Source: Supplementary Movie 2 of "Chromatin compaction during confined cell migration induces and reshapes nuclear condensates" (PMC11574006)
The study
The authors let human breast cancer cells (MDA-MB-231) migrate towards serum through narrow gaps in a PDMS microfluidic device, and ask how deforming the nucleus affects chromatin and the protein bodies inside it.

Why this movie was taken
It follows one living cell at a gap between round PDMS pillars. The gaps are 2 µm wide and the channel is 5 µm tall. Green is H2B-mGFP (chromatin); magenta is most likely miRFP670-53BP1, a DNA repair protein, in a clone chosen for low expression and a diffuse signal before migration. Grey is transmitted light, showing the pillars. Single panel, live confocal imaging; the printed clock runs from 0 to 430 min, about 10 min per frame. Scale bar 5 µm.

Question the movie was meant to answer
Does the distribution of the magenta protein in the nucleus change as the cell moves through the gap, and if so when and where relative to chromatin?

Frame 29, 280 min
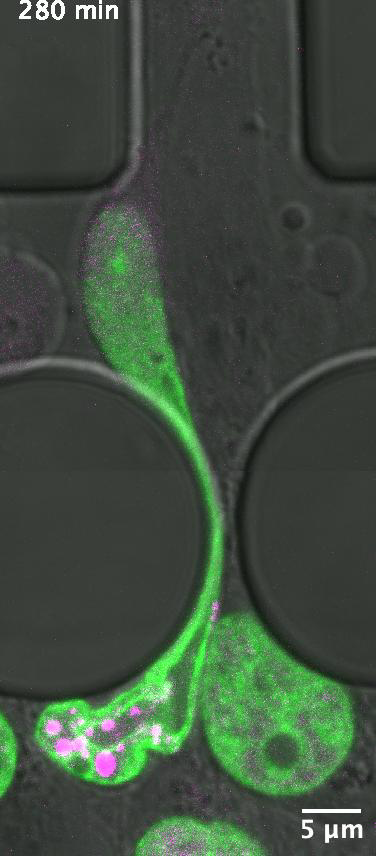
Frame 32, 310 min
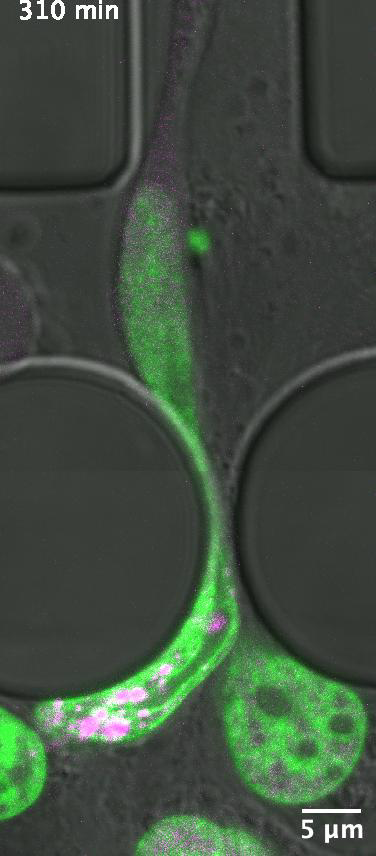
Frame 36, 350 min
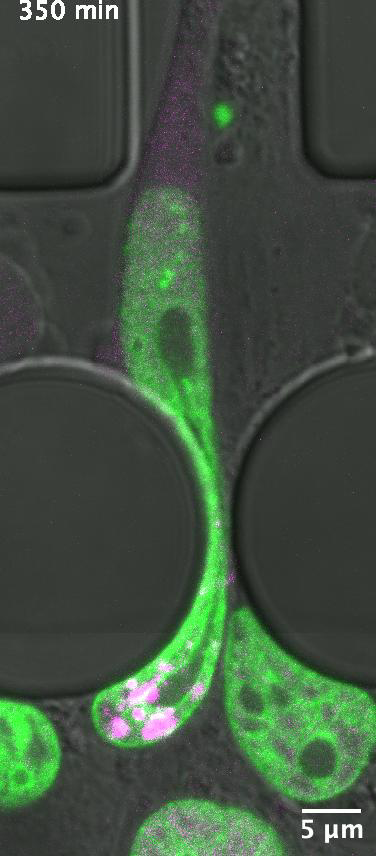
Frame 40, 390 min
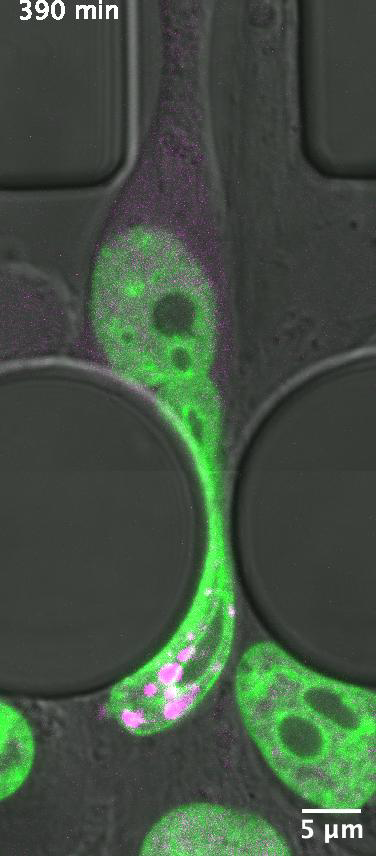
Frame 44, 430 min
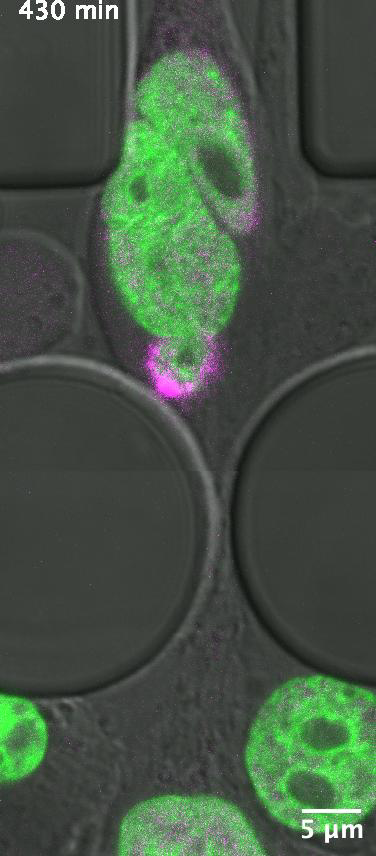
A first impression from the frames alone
Bodies appear to leave the nucleus intact and then coat a trailing chromatin bud. A faint patch lies outside the rear at 390 min. At 400 min a small ring-like H2B bud sits beside a compact magenta body at the margin. At 410 min bright, still compact bodies lie beyond the H2B edge, and at 430 min the signal forms a crescent around an H2B-rimmed bud. I infer that a second opening at the rear let condensates out without immediate dissolution, and that they then spread over the bud surface as a wetting liquid might. This would be a route for clearing nuclear condensates in bulk and for seeding a micronucleus with concentrated protein. It also occurs at the end furthest from the gap, whereas the early leak was at the front.

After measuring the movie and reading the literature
Protein droplets bulge out behind a squeezed nucleus
In one filmed cancer cell, as the squeezed nucleus was finally pulled through a narrow gap, some protein droplets in its rear moved beyond the edge of the DNA and ended as a bright cap around a DNA bud still attached to the nucleus; the movie cannot show whether they left the nucleus or sat in a DNA-free bulge of it.

What would decide the main question, an envelope or lamin marker in 3D, is absent, and no second 53BP1 movie exists to test repetition. Everything below is one cell and one passage.

The observation holds. In frames 30-40, 0 of 11 have bright bodies beyond the chromatin; in frames 41-44, 4 of 4 do. A dim patch appears at 390 min. At 400 min a small chromatin bud has a compact body beside it. At 410 min roughly a fifth of the bright signal is past the H2B edge, up to 1.5 µm; the share depends on threshold, the onset does not. The clearest outside bodies have green 24-28 above background, against about 76-172 for those inside.

Frame 43, which the first reader lacked, shows a chromatin bulb with separate bodies on its outside and others still within. Ten minutes later the nucleus has recoiled and the signal is a crescent around an attached bud. Channels agree there within about 1 px at the nucleolus, so lag does not make the cap. Spreading as a liquid is not needed and was not tested. No micronucleus is seen.

Did bodies leave the nucleus? I prefer a chromatin-poor herniation (55%) to escape (30%). In a far zone, the rear shows no diffuse leak in 6 of 6 frames from 380 to 430 min, though the same measure detects front leakage. Against this, dilute protein was depleted, front leakage at 360-390 min suggests a rupture somewhere, a nearer rear ring rose at 410 and 430 min, and the 430 min halo is broader than before.

The paper prints the end state. Fig. 3e 'After' is this cell with its cap, yet the text cites it for dissolution and does not mention the cap. Fig. 5c stops at half-passage, Fig. 6 draws bodies only inside, and Fig. S6e treats rupture as yes or no. Whether the paper's 'after' counts are affected in other cells cannot be told from this one.

Chromatin leakage and multi-site rupture in confined migration are known, and blebs are chromatin-poor (abstracts). What is left is a timed example of squeezing-induced bodies displaced beyond chromatin and carried as a cap, in 1 cell, with the cap itself already printed. It is a modest lead: in this cell, loss of bodies was not complete dissolution by the last frame.

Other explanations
(a) True escape through a rear opening, bodies intact: 30%. For: compact bodies with near-background green, and a probably ruptured nucleus. Against: no rear leak in the far zone in 6 of 6 frames (39-44), with the weak-reservoir caveat.

(b) Liquid wetting as the cause of the crescent: about 15% as main cause (overlaps with a and the best explanation). It was not tested. Separate bodies already surround the bulb at 420 min, so compression suffices; one final frame cannot show spreading.

(c) 53BP1 binding exposed or damaged chromatin in the bud: 5-8%. Against: signal peaks at or outside the H2B edge and bodies were there 30 min earlier.

(d) Artefact or out-of-plane bodies: about 5%. Thresholds do not move the onset. Channels are taken one after another; at frame 44 the nucleolar hole sits at (220.9,173.8) in green and (220.8,172.8) in magenta, about 1 px apart, so channel lag does not make the cap there. At frames 41-43 the hole measure was unreliable (4-14 px, unequal areas), so lag is not excluded in those frames by this test.

(e) Foreign debris: <3%; bodies look continuous with those inside but were not tracked individually.

(f) Micronucleus seeding: not shown; the bud is attached in the last frame.

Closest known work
NEAREST OPENED: PMC11574006 (source): the same cell and cap, in Fig. 3e, without comment. What remains new is only the sequence at 390-420 min: bodies pass the chromatin edge before release and persist as a cap, in 1 cell.

NEAREST OPENED FROM OTHERS: PMC12583611 (passages): rupture and chromatin leakage in confined migration; the passages read did not describe condensates.

PMC8928808 (passages): multi-site rupture after small-pore migration, and that such migration squeezes out nucleoplasmic proteins; fixed cells, not droplets.

PMC12254321 (passages): condensates and chromatin heterogeneity; no rupture or 53BP1 passage returned.

Abstract only: PMC11883270 and PMC13060922 (blebs have lower DNA or histone density, so H2B-poor containment is ordinary); PMC3206950 (attached nuclear buds with broken lamin B1); PMC4962089 (repeated ruptures in lamin A/C-deficient cells).

Memory lead, not tested: PML bodies in cytoplasm after rupture in laminopathy cells (De Vos and others, 2011); not returned by checks.

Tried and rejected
Rejected: threshold artefact for the onset (9 of 9 pairs); channel lag as cause of the 430 min cap.

Inconclusive: whole-lobe channel correlation; hole registration in frames 41-43; dissolved amount, because bright sum falls from about 300k at frames 42-43 to 210k at frame 44 while total magenta rises from 1.12M (frame 38) to 1.45M (frame 44), both clipped.

Replaced: the near-ring leak measure of a check included halo, the H2B-poor front tip and, in some frames, wrong masks or neighbours, so its front value of +17.8 at frame 10 is not a clean leak. A check replaces it with a farther zone; there the early front leak is small (+3.2 at frame 11) and falls to about 0 by frame 13, partly because the zone includes cell-free area.

